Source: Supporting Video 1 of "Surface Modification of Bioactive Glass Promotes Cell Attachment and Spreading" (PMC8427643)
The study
The authors culture mouse embryonic fibroblasts (MEF) on two bioactive glasses, silicate-based S53P4 and phosphate-based Sr50. Each is used untreated, washed in basic buffer and silanized (WBS), or WBS plus fibronectin coating. They compare cell adhesion, movement, division and shape.

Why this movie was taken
It is one of six time-lapse movies, one per glass condition, used to track cells by hand. The printed label is "S53P4", with no treatment suffix, so this is the untreated silicate glass. The cells were in serum-containing medium and had 2 h to attach before filming. Single panel, greyscale transmitted light, no fluorescent marker; EVOS FL Auto microscope, 20× objective. The glass discs had been mechanically polished; the paper does not say what the diagonal lines or small particles in the frames are. Imaging is stated to last 12 h; the file has 35 frames, the frame interval is not given and no clock is printed. Scale bar 50 µm.

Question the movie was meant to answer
How do fibroblasts attach, change shape, move and divide on untreated S53P4 glass over the imaging period?

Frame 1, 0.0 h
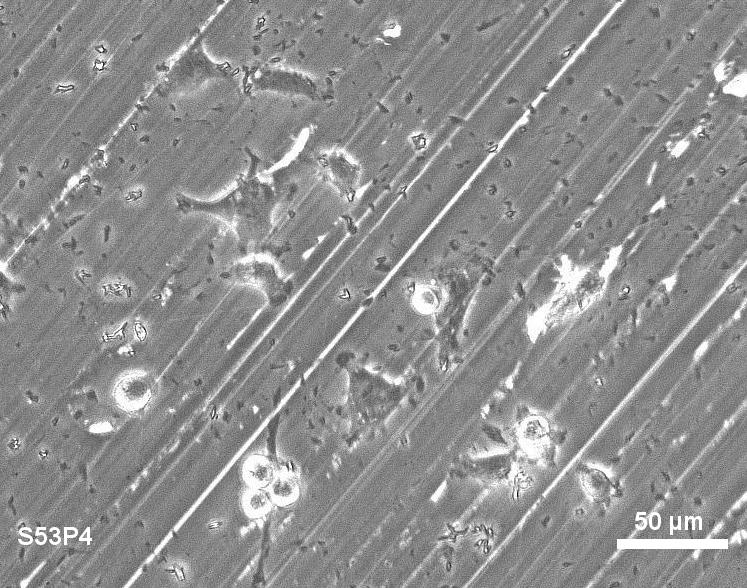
Mouse embryonic fibroblasts are settling on untreated S53P4, a silicate glass that does not stay inert in medium. From other work, it releases sodium and calcium, raises local pH and forms a silica-rich layer that can later gather calcium phosphate. Fibroblasts generally grip such a surface through integrins bound to adsorbed serum proteins such as fibronectin and vitronectin. Actin polymerization then pushes out lamellae, while myosin tension on adhesions shapes and moves the cell. The movie tests how well this bare, reactive surface supports spreading, migration and division.

After the 2 h attachment period, the population is at mixed stages. Several fibroblasts have already spread into thin, low-contrast polygons, some about 50 µm across, with concave edges drawn between pointed processes, which suggests anchored corners under tension. Others remain round and refractile, roughly 15–20 µm wide, including a cluster of three with thin processes extending on either side, probably from a spread cell beneath or beside them. A single frame cannot tell whether round cells are late to spread, in mitosis or detaching. The parallel lines are probably polishing grooves, which could guide cells, yet the spread cells show no consistent alignment with them so far.

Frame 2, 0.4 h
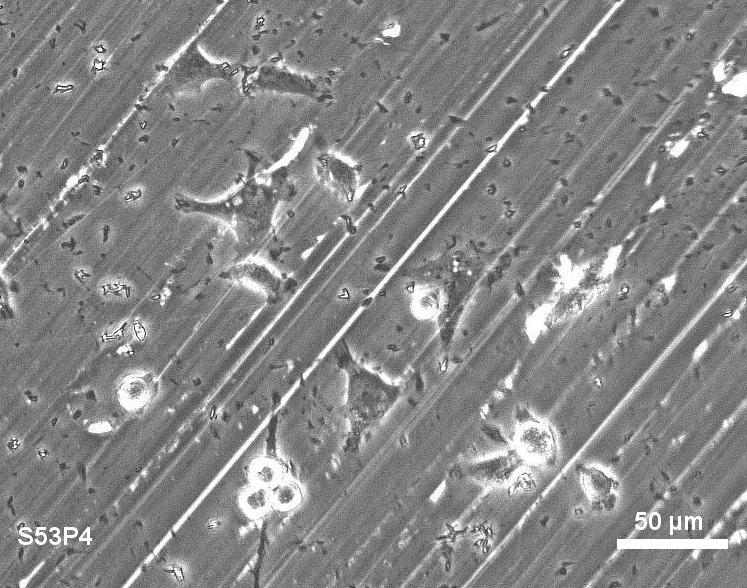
The spread fibroblasts are remodelling in place, pulling some edges inward while extending others, rather than moving any distance. The polygonal cell near the middle draws its blunt upper end into a pointed process that reaches several micrometres toward the bright groove, while its body becomes more compact. Beside a round cell, its spread neighbour narrows its lower tail, which retracts by about 5 µm, and keeps a broad, thin margin at the opposite end. This is probably early front-rear polarity: actin pushes the broad margin while myosin shortens the tail as its adhesions release. The bodies look darker and their edges crisper, but the whole field dims and sharpens together and the cells keep the same brightness relative to the glass, so this is no evidence that they thicken.

The round cells have not flattened or divided; the trio only shifts slightly, with its processes still in place. This is too short a time to separate slow spreading from mitosis or weak adhesion.

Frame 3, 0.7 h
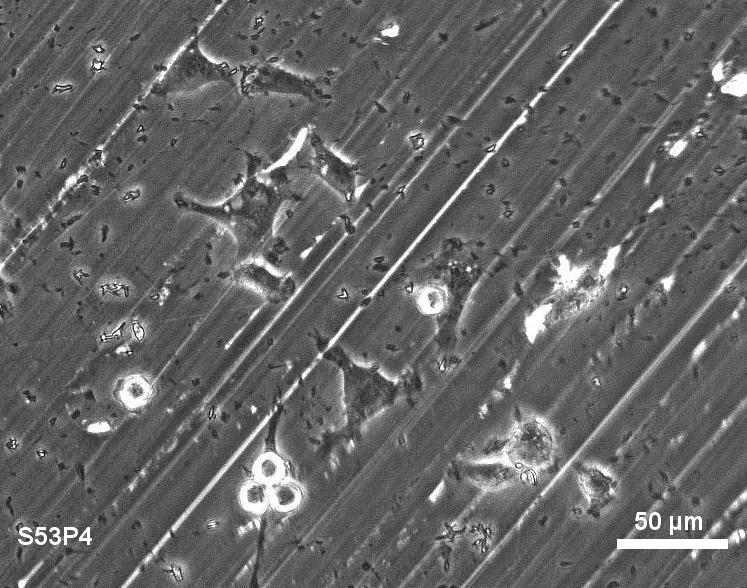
At least one late-attaching fibroblast is now spreading, while already flattened cells keep probing the glass. The round cell at lower right, beside an elongated neighbour, loses most of its bright halo and becomes a lower, granular body. It was therefore viable and probably slow to engage its adhesions rather than detaching; focus alone is unlikely, since the trio and other round cells stay strongly refractile.

The central polygonal cell pushes its upper process across the bright groove, advancing about 10–15 µm to a forked tip, and broadens its lower foot. Actin-driven protrusion, probably stabilized by new adhesions, can thus cross this surface feature. The small compact cell in the upper half also extends a pointed process toward its polygonal neighbour.

The cell I described as polarizing now has a blunter, wider tail, so that earlier retraction was probably local remodelling rather than committed front-rear polarity. No division is visible.

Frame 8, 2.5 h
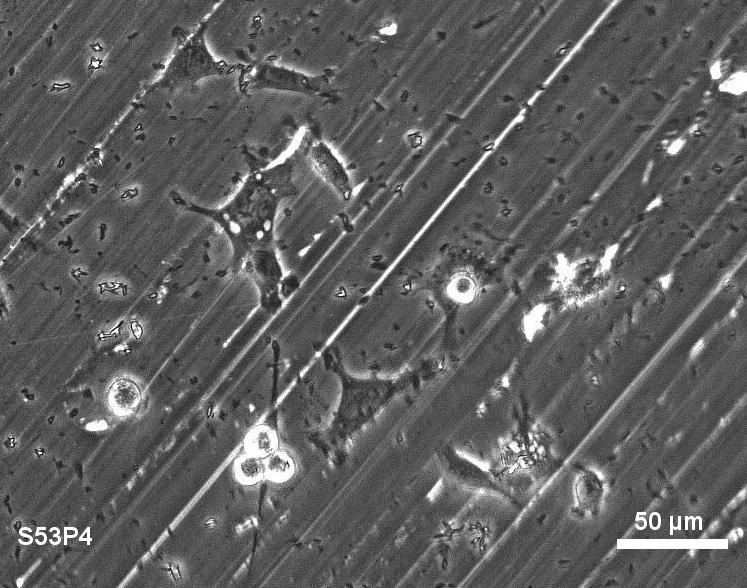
The spread fibroblasts are still exchanging anchors, and one now seems to move by extending first and pulling its body after. The process above the trio lengthens about 25–30 µm across the bright groove, mostly early on, while the three round cells shift the same way by about 13 µm, chiefly near the end. They probably ride on a spread cell whose myosin draws its body toward new front adhesions.

The central cell grows a side process toward the foot of its neighbour while its upper tip withdraws to the near side of the groove, so the stabilization I inferred was at most temporary. The round cell beside that neighbour shifts about 15 µm over it without flattening, perhaps carried by it.

The late spreader flattens by 1.1 h into a low body with a pointed process, confirming that it can grip the glass. It then gains bright granules as angular particles that lay beside it shift onto its margin, so the cell is probably gathering loose material from the surface; some rounder granules could be its own vesicles. The isolated round cell at left has not clearly flattened. No division is visible.

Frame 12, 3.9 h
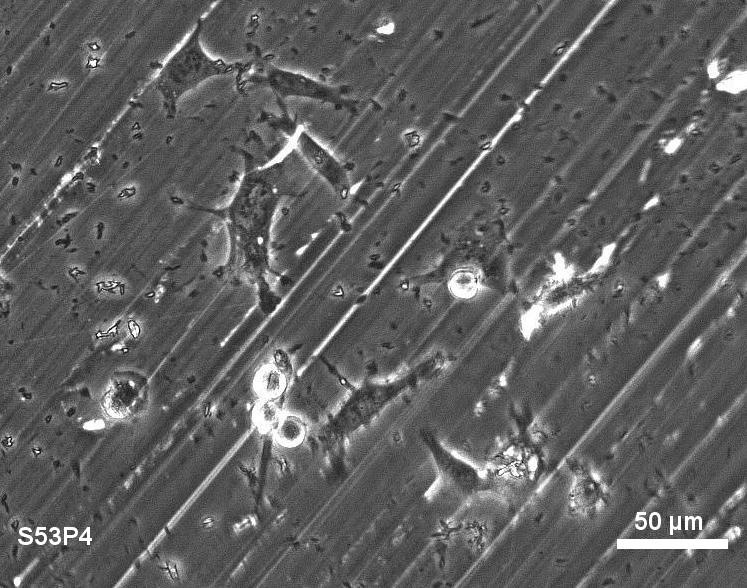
The fibroblast that probably lies beneath the trio completes its advance: its body moves into the territory its front process had claimed. The leading round cell shifts about 27 µm, half of it early, then slows as the front process is used up, while a tail trails behind. The trio reshapes from a triangle into a bent chain yet stays together, as expected if a remodelling cell carries it. Staying round for nearly 4 h without dividing argues against ordinary mitosis.

Its polygonal neighbour holds shape, then late on collapses its upper arm into a thin strand, probably a retraction fibre left as adhesions fail under myosin tension. Its body is now elongated roughly along the grooves, a first hint of guidance, but in one cell.

The spread cell carrying the single round cell thins and releases its lower tail, then sends a process sideways, so it is repolarizing. The isolated round cell at left loses more halo and darkens, strengthening the case that it is flattening. No division is visible.

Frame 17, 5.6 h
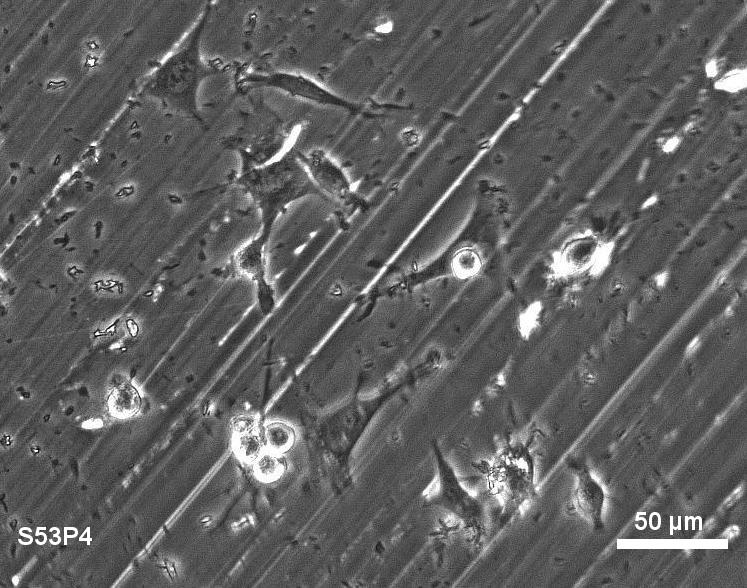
The cell probably lying beneath the trio reverses its migration. Its upper process thins and reaches the foot of the small cell in the upper group at about 4.6 h, then loses contact; the round cells shift back by about 18 µm, fastest at the end, leaving a trailing strand. This could be contact inhibition of locomotion, but the drift back may start before contact. A small cap seen earlier on the trio accounts for the apparent fourth body, so this is not evidence of division.

The fibroblast beneath the single round cell probes sideways, then stabilizes a roughly 50 µm process that reaches the bright groove, and becomes a spindle running loosely along the grooves. Its polygonal neighbour absorbs its thin strand and broadens into a triangle, weakening my guidance hint there.

In the upper group, the large polygon and the small cell below it, separate at 0 h but pressed together since, draw apart until only a neck joins them. This is two cells disengaging, not one dividing. Beside the dividing stretch of scale-bar glass, a granular cell becomes a spindle, probably engaging the surface. The isolated cell at left, dark and lobed until 5.3 h, becomes round and bright again, so its spreading was real but not held. Near the bright debris at right, another cell abruptly rounds after 5.3 h: retraction or mitotic entry.

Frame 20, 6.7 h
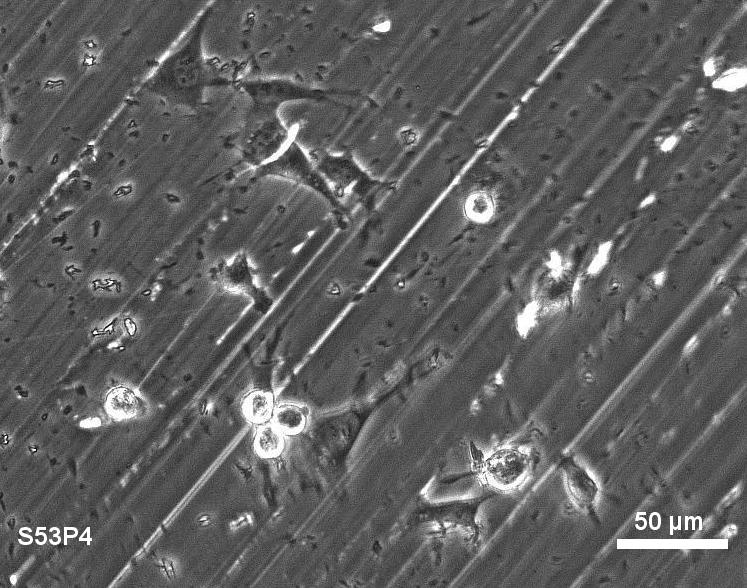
The fibroblasts are now moving mainly by releasing old anchors. The one beneath the single round cell lets its 50 µm process thin, then detach, leaving scattered remnants. Its passenger shifts about 25 µm toward the opposite pole, mostly after 6.0 h. That process therefore ended as a tail, probably released by myosin tension, rather than a lasting anchor.

The trio's probable carrier retreats further until 6.0 h, then reverses, carrying the round cells back by about 25 µm behind a broadening, forked front. Repeated reversals suggest unstable polarity rather than persistent avoidance after contact.

The neck between the two upper cells thins to a strand at 6.0 h and breaks by 6.4 h. The small cell is left compact but keeps its foot at the same groove, while the polygon swings its body toward its other neighbours, so a cell–cell link has failed, not a cell. Above it, the spindle links to its triangular neighbour.

The abruptly rounded cell near the right loses its halo and shifts without visible daughters, favouring transient contraction. The granular late spreader rounds up by 6.0 h while still holding a thin process, through failing adhesion or possible mitotic entry.

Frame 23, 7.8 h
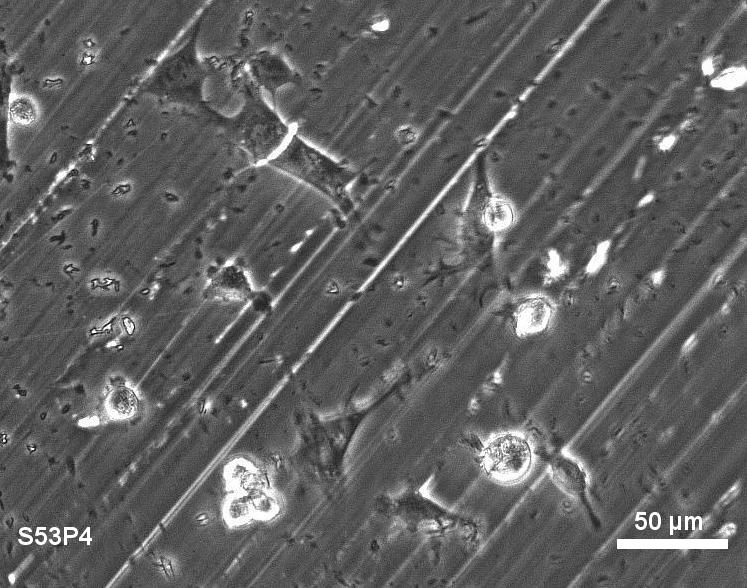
The cell carrying the trio loses its anchorage and collapses. Its processes at both ends narrow through 7.4 h while the round cells barely advance; by 7.8 h they are gone, leaving small remnants, and the cluster has jumped about 40 µm back toward the lower pole. The cluster now seems to include a fourth rounded body, probably the carrier itself, so its forked front was not a durable anchor. Myosin contraction over failing adhesions is the likeliest cause; mitotic rounding remains possible, but no division is visible.

The carrier of the single round cell does the opposite, re-spreading downward with a broad, branched front and leaving a tapered tail at the groove. Its passenger shifts about 9 µm. The nearby cell that had lost its halo slides about 15 µm and rounds again over one of the bright particles it had lain between, supporting repeated contraction.

In the upper group, the spindle breaks from its triangular neighbour and shortens, while the cell below extends a process and makes contact with that neighbour. The granular late spreader loses its remaining process after 7.4 h and becomes a smooth sphere without daughters, so its fate is unresolved.

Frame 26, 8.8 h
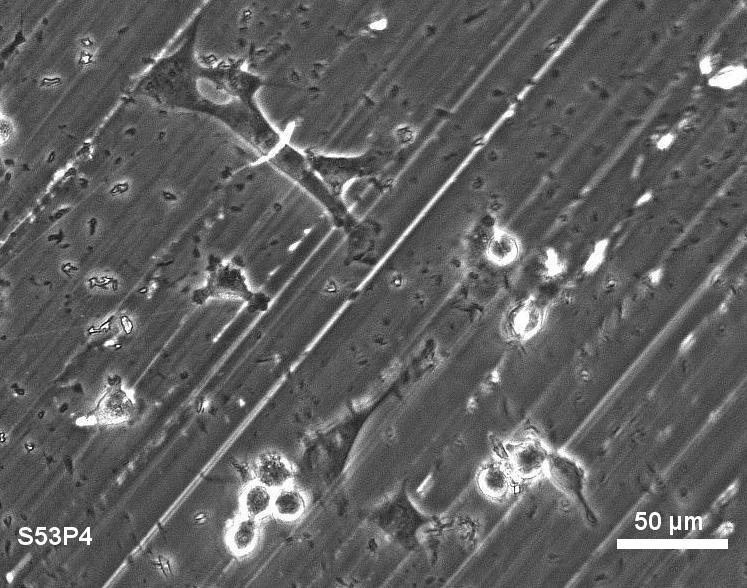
The granular late spreader completes the first convincing division of the movie. It stays a single sphere a little over 20 µm wide through 8.1 h, then by 8.5 h two smaller round cells lie side by side in its place, still touching and beginning to separate by 8.8 h. The smooth sphere just before the split is probably mitotic rounding, when cells dismantle their integrin adhesions (PMC9106588). It had already been rounded with processes since 6.0 h, so that earlier stage may instead have been slow adhesion loss or an early start to mitotic entry. Neither daughter has yet clearly respread.

The carrier of the single round cell fails instead. It stretches into a narrow spindle with a process past the groove at 8.5 h, then within about 0.3 h loses both ends, leaving remnants and shifting its passenger about 18 µm. Myosin tension overcoming sparse adhesions is again likely.

Beside the trio, a spread cell, probably its carrier, reappears, then rounds again as a fourth body, so division is not needed to explain four.

In the upper group, one cell extends a foot about 15 µm toward the groove beside its neighbour. The isolated round cell at left becomes angular, possibly spreading.

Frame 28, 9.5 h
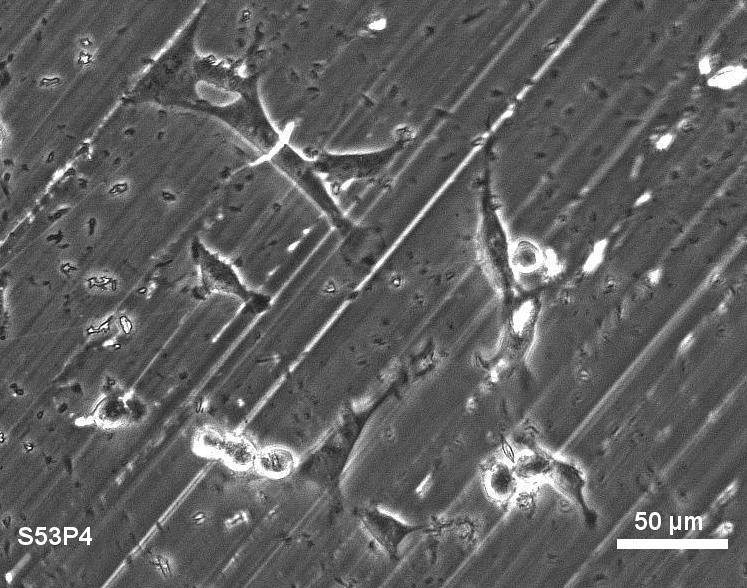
The carrier of the single round cell recovers quickly from its collapse, so the failure I described was reversible. It is already a roughly 45 µm spindle by 9.2 h and about 70 µm long by 9.5 h, with its upper tip at the bright groove and a side process. Actin protrusion has probably found new adhesions as myosin tension eased. Its passenger shifts only about 12 µm and stays round. The repeatedly contracting cell below also loses its rounded form and sends out feet, supporting cycles of contraction and respreading.

The trio swings steadily about 30 µm into a nearly straight chain. The fourth body is no longer distinct; the carrier may have thinned beneath the chain, but no obvious spread body shows.

After division, the daughter beside the spindle neighbour becomes irregular and less refractile, probably beginning to flatten, while its sister stays rounder. A small cell at mid-left becomes a spindle lying across the grooves, weakening the case for guidance. The isolated round cell at left gains a dark lobe without clearly spreading.

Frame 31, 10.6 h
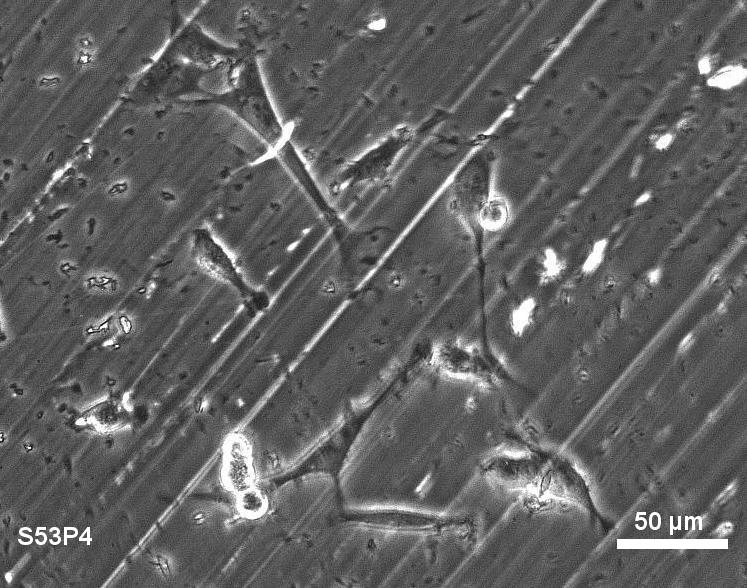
The carrier of the single round cell now moves by pulling its body toward its upper end. It forms a fork at the groove by 10.2 h; its body then gathers there, and its passenger, after wavering about 10 µm, jumps about 23 µm upward by 10.6 h. A strand about 50 µm long still links it to the cell below, which lies against the triangular cell's process; adhesions probably resist myosin tension at both ends. That lower cell is the one that had contracted repeatedly. It has now crawled off a bright particle that was on the glass from the start, so the particle added to its brightness, but the rounded outline around it was the cell's own and the cycle stands.

The rounder daughter flattens mainly after 10.2 h, becoming low and granular, so at least one daughter re-engages the glass after division. Its sister overlaps the spindle neighbour and cannot be traced securely. The isolated cell at left also lengthens to about 35 µm by 10.6 h, so it is spreading again.

In the upper group, the small cell releases its neighbour and becomes a spindle along the grooves, consistent with guidance; another spindle, below the triangular cell, lies oblique to them. The trio pivots toward vertical but stays round; a thin process reappears beyond it, probably from a spread cell beneath.

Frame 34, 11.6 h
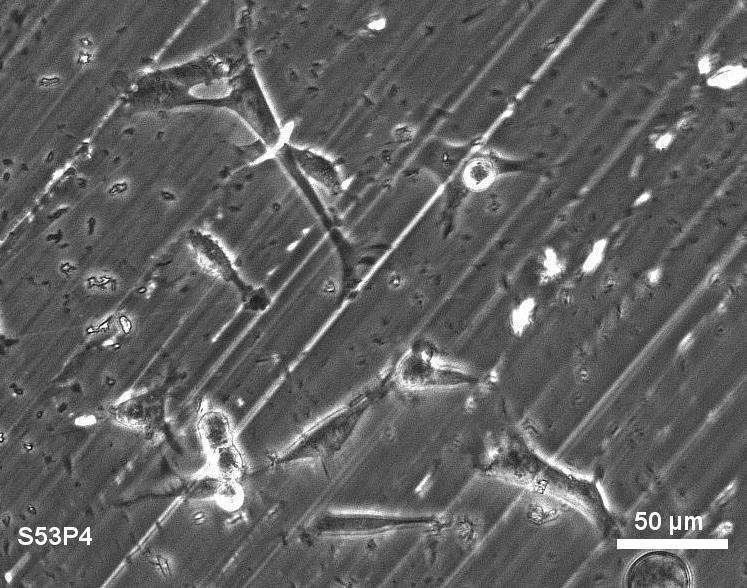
The carrier of the single round cell loses its lower anchor and then re-spreads. By 10.9 h the 50 µm strand and its body outline are gone, and the passenger has moved about 17 µm toward the groove, as expected if myosin tension pulled the tail free. By 11.3 h the carrier has spread in three directions across the groove, and its passenger barely moves.

The small spindle in the upper group repeats this cycle: it rounds by 10.9 h, then flattens beside its neighbour's long process by 11.3 h without daughters, favouring contraction over mitosis. That process reaches the groove and grows several feet. The triangular cell and the spindle below it separate by 11.3 h.

The isolated cell at left completes its second spreading: processes at both ends make it about 60 µm long by 11.3 h, then it moves off the small bright particle that has lain beside it since 0 h. Its earlier roundness was the cell's own, since the particle was separate throughout. The trio shifts about 10 µm, and its upper members lose halo, perhaps beginning to flatten. The daughters cannot be resolved from their neighbour.

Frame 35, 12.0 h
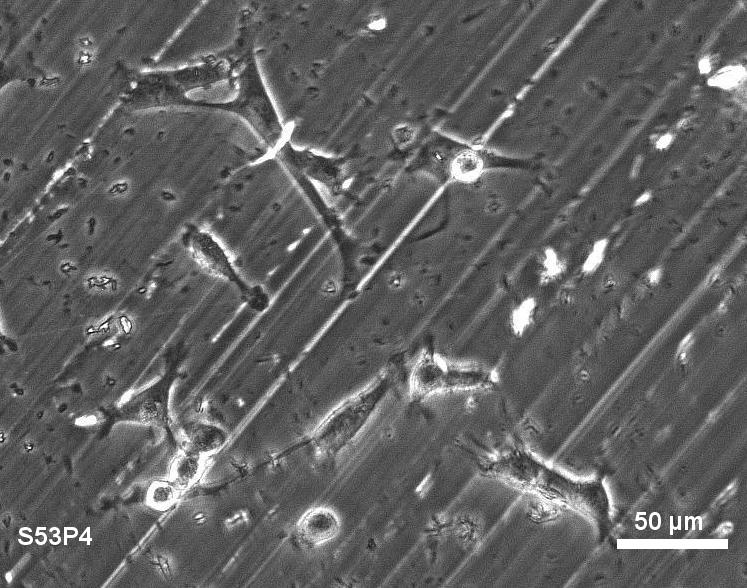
The fibroblasts end the 12 h still alternating between anchorage and release. The roughly 60 µm spindle that had separated from the triangular cell lets go of a particle clump its tip had reached and collapses into a sphere nearly 20 µm wide at its opposite end. The clump was there before the cell arrived, so it is not cell residue. Either myosin contraction over weak adhesions or mitotic entry could do this, because partial adhesion loss rounds interphase cells much as mitosis does (PMC10165398); no daughters appear before the movie ends.

The trio pivots again, its lowest member swinging about 30 µm while the uppermost shifts little and loses most of its halo. This supports that member beginning to flatten, although overlap with its neighbour could contribute. The triangular cell gathers its body away and leaves a thin process stretching back toward the trio, probably a tail still held by adhesions.

The late-spreading cell at left becomes clearly three-pointed with concave edges, so untreated glass can support delayed, tensioned attachment. The single round cell's carrier withdraws its lower arm, leaving a thin curved strand, as its passenger shifts about 6 µm. The earlier division remains the only convincing one.

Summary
Mouse fibroblasts on untreated S53P4 repeatedly build and lose anchorage. From other work, integrins grip serum proteins adsorbed on the reactive glass, actin extends processes, and myosin tension pulls the body forward or tears weak adhesions free. Here, spread polygons and round cells coexist at 0 h. By 2.5–3.9 h, processes extend and bodies follow, but the trio's probable carrier reverses by 5.6 h and again by 6.7 h. Several cells lose their anchors and collapse: the trio's carrier by 7.8 h, when the cluster jumps about 40 µm, and the single round cell's carrier by 8.8 h. The latter re-spreads to about 70 µm by 9.5 h, so its collapse is not terminal. One cell flattens at 1.1 h, gathers particles, rounds by 6.0 h, is a smooth sphere by 7.8 h and divides between 8.1 and 8.5 h; at least one daughter then flattens. The isolated left-hand cell flattens partly at 3.5–5.3 h, rounds again by 5.6 h, and spreads fully only from 10.6 h. At the end, spread cells still coexist with round ones, including a newly rounded spindle.

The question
Partly. Untreated S53P4 supports attachment, but unevenly: many cells are already spread at 0 h, one needs two attempts (3.5–5.3 and 10.6–12.0 h), and others stay round. Shapes shift between polygon, spindle and sphere (2.5, 6.7, 9.5 and 12.0 h). Movement is mostly local and often reversed, with extension, body advance and tail release. Spindles lie both along and across the grooves, so consistent guidance is not supported. I saw one convincing division, with paired daughters visible at 8.5–8.8 h. One field gives no reliable division rate, adhesions are unlabelled, and times depend on the stated duration. By itself the movie cannot show what the glass causes.

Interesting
1. The trio and the single round cell stay round for most of 12 h while apparently riding on spread neighbours. They may be dying or unable to reach the glass; the trio's uppermost member may finally flatten. A round cell also sits over a spread one for hours in the S53P4-WBS movie, so this is not unique to untreated glass. Carriage is moderately certain, viability unknown. Live/dead dye, membrane labels and z-stacks would test this.

2. Collapse followed by re-spreading suggests contractility outpacing adhesion strength. The cycle is clear in the single round cell's carrier and in the cell among the bright particles; the cause is a guess, though partial adhesion loss alone can round interphase cells (PMC10165398). Paxillin and actin reporters, traction-independent adhesion assays and mild myosin inhibition could test it, with local pH and calcium measured alongside.

3. The small mid-left cell, which parts from a larger neighbour by 6.4 h, keeps its lower foot within about 2–3 µm of one point on a groove from about 3.5 to 12.0 h while its body reshapes, unlike the anchors lost elsewhere. Local topography or protein deposits may stabilize it. I am fairly sure of the persistence, not the cause. Surface profiling, fibronectin staining and smoother or patterned glass would separate these.

